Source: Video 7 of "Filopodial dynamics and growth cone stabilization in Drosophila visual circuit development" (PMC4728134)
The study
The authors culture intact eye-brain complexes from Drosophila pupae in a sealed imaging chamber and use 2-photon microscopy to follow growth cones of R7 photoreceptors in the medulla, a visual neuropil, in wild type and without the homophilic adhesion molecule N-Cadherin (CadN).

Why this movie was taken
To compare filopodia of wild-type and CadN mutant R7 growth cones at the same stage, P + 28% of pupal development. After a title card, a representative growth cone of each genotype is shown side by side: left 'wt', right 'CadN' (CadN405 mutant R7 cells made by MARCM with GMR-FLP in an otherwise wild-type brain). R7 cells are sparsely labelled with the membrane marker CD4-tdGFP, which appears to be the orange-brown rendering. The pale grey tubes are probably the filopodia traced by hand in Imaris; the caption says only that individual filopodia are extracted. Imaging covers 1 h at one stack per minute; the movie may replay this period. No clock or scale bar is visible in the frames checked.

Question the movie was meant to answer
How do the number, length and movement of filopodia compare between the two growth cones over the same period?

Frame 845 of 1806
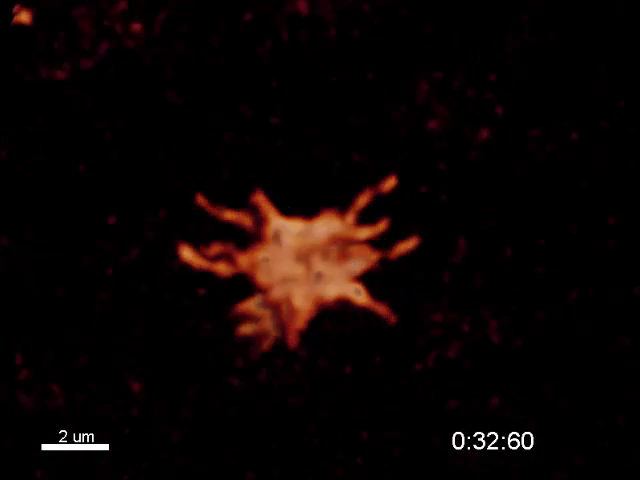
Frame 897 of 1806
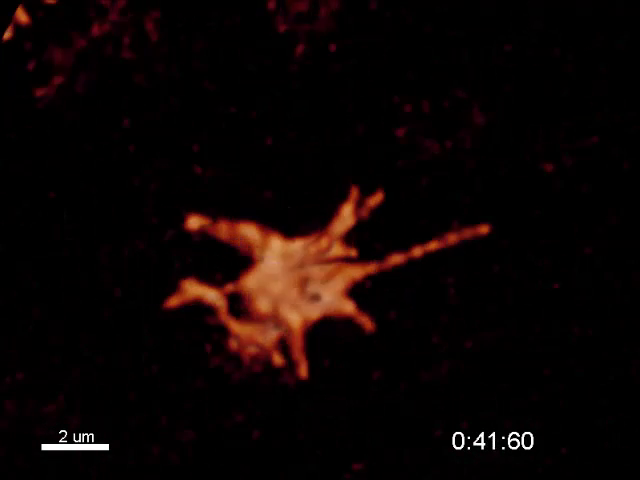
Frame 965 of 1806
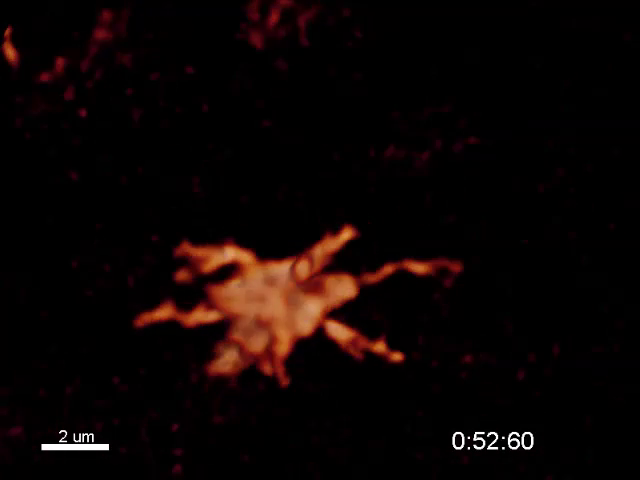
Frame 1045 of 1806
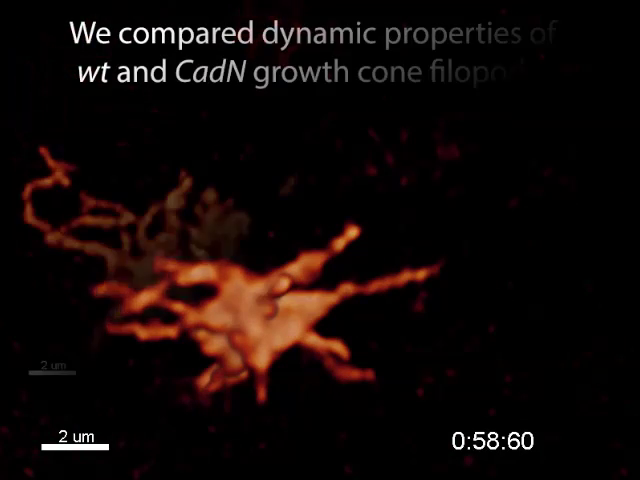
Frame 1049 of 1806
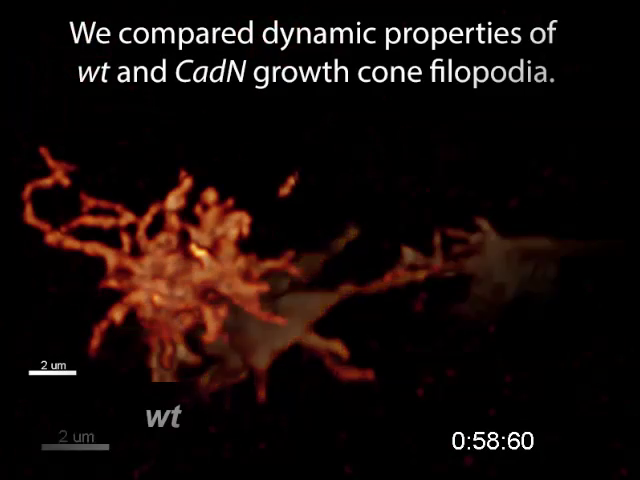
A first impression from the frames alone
A CadN mutant filopodium creeps, leaps about 1.5 µm in a minute, then keeps a stable shaft under a restless tip. Seen: a spike at about 36 min creeps outward until 40 min, reaches nearly 4 µm by 0:41:60 looking thin and beaded, loses about 1 µm by 44 min, becomes wavy and hooked, then straightens and is still present at 0:58:60. Established: in growth cones generally, filopodium length reflects tip actin assembly against retrograde flow. Inference: without CadN this cone can still make fast bursts and hold a shaft for over 20 min, so the defect is not a general loss of fast or persistent filopodia. The switch from creep to leap suggests a tip that changes assembly state, or an adhesive hold that does not use CadN. The unhighlighted filopodia thus cut against the movie's caption, although long-lived filopodia also occur in wild type.

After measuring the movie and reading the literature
Mutant filopodium's one-minute leap is probably ordinary jitter
One thin process of a fly photoreceptor growth cone lacking N-Cadherin appears to shoot out about 1.7 micrometres between two one-minute images, but it mostly springs back a minute later, and jumps of similar size can be seen on another process of the same cell and on a normal cell.

Three things the first reader's interpretation needs could not be tested here: depth, tip actin and adhesion. The file is a 2D rendering of a membrane label from one mutant cone at 1-min intervals.

What is seen, in one filopodium: the right-hand process is 2.98 um long at 41 min and 4.65 um at 42 min, a gain of 1.67 um that holds at three thresholds while the cone body barely moves. The two images are adjacent and distinct, and the process at 42 min is thin, straight and beaded.

The story around it is weaker. The process had already gained 1.1 um between 38 and 40 min, and the movie shows no separate image for 39 min, so there is no clean creep. By 43 min it had lost 1.32 um. Afterwards it varied between 2.4 and 3.9 um, with further one-minute extensions of 1.50 and 1.22 um. It persists to 59 min, but its length is not stable, and its origin at 33-35 min is unclear.

Is such a step unusual? In the mutant, 9 of 229 linked steps were extensions of at least 1 um, 6 of them not on this process after 37 min. By eye 5 are clear, 2 of these outside this process; 3 are plausible and 1 is wrong. In wild type, one process in Video 3 extends by at least 1.4 um in a minute and shortens again. I withdraw the earlier comparison of rates: most of the largest wild-type links were tracking errors, and the tracker misses the published genotype difference. Against my reading, this is the largest mutant step, and at one threshold of three large extensions outnumbered large retractions 9 to 0; at the others they did not.

The best explanation is ordinary stochastic extension and retraction (inference, about 80%). Cultured growth-cone filopodia extend at 4-5 um/min, so no special tip state is required. A swing out of depth could supply much of the step (about 15%).

The paper already covers the main point. Fig 7 reports lower average speed and length in the mutant, not arrest, and counts mutant filopodia lasting over 60 min. One fast process does not contradict a lower mean. The caption refers to one highlighted mutant filopodium, and its traced length does vary less than the wild-type one. What remains unpublished is the spread of single steps in the mutant, which one projected cone cannot settle.

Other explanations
(a) Swing from depth into the viewing plane supplying most of the step: about 15%, untested. For: projection only; the process is straighter at 42 min. Against: a 4.65 um process projecting to 2.98 um must be tilted about 50 degrees, spanning about 3.6 um in depth, lost in one minute. (b) A tip state switch from creep to leap: under 5%. For: -0.09 then +1.67 um. Against: no clean creep, leaps reverse and recur, no tip marker, 1-min sampling. (c) A CadN-independent adhesive hold on the shaft: untestable here; persistence is seen, but not a constant length or an anchored point. (d) Two filopodia joined as one: low from 37 min on, open before 35 min. (e) Playback artefact: rejected for 41-42 min; repeated images do blur timing elsewhere.

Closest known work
PMC4728134 (source, opened) is nearest: same movie; mean slow-down, long-lived mutant filopodia, stochastic extension/retraction. Left over: only the single-step trace of this mutant process. PMC5626553 Filopodyan (opened): single Xenopus retinal filopodia extend, stall and retract, with surges followed by retraction; about 66 nm/s. Same kind of motion; differs in species, culture, 2 s sampling, no CadN loss. PMC7067798 (opened, passages): R7 short- and long-lived filopodia at P60, autophagy mutants, not CadN. PMC12931088 (opened, one passage): 4D tracing of photoreceptor filopodia; says 3D analysis is required.

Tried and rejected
Wild-type versus mutant step rates (3.9% against 3.4% and 3.7%) are withdrawn: inspection of the 9 largest wild-type links showed mostly mismatched tips, including the axon shaft, rates change with threshold, and the tracker gave means of 0.59, 0.58, 0.59 um per step over 0.3 um, so it does not recover the published genotype difference. It does recover the known leap as the top mutant step. First length script at threshold 85 broke thin shafts. Shaft width and brightness along the path were too path-dependent to test depth swing. Traced tubes precede the event and are held still for long stretches; intervals between displayed traces are unknown.

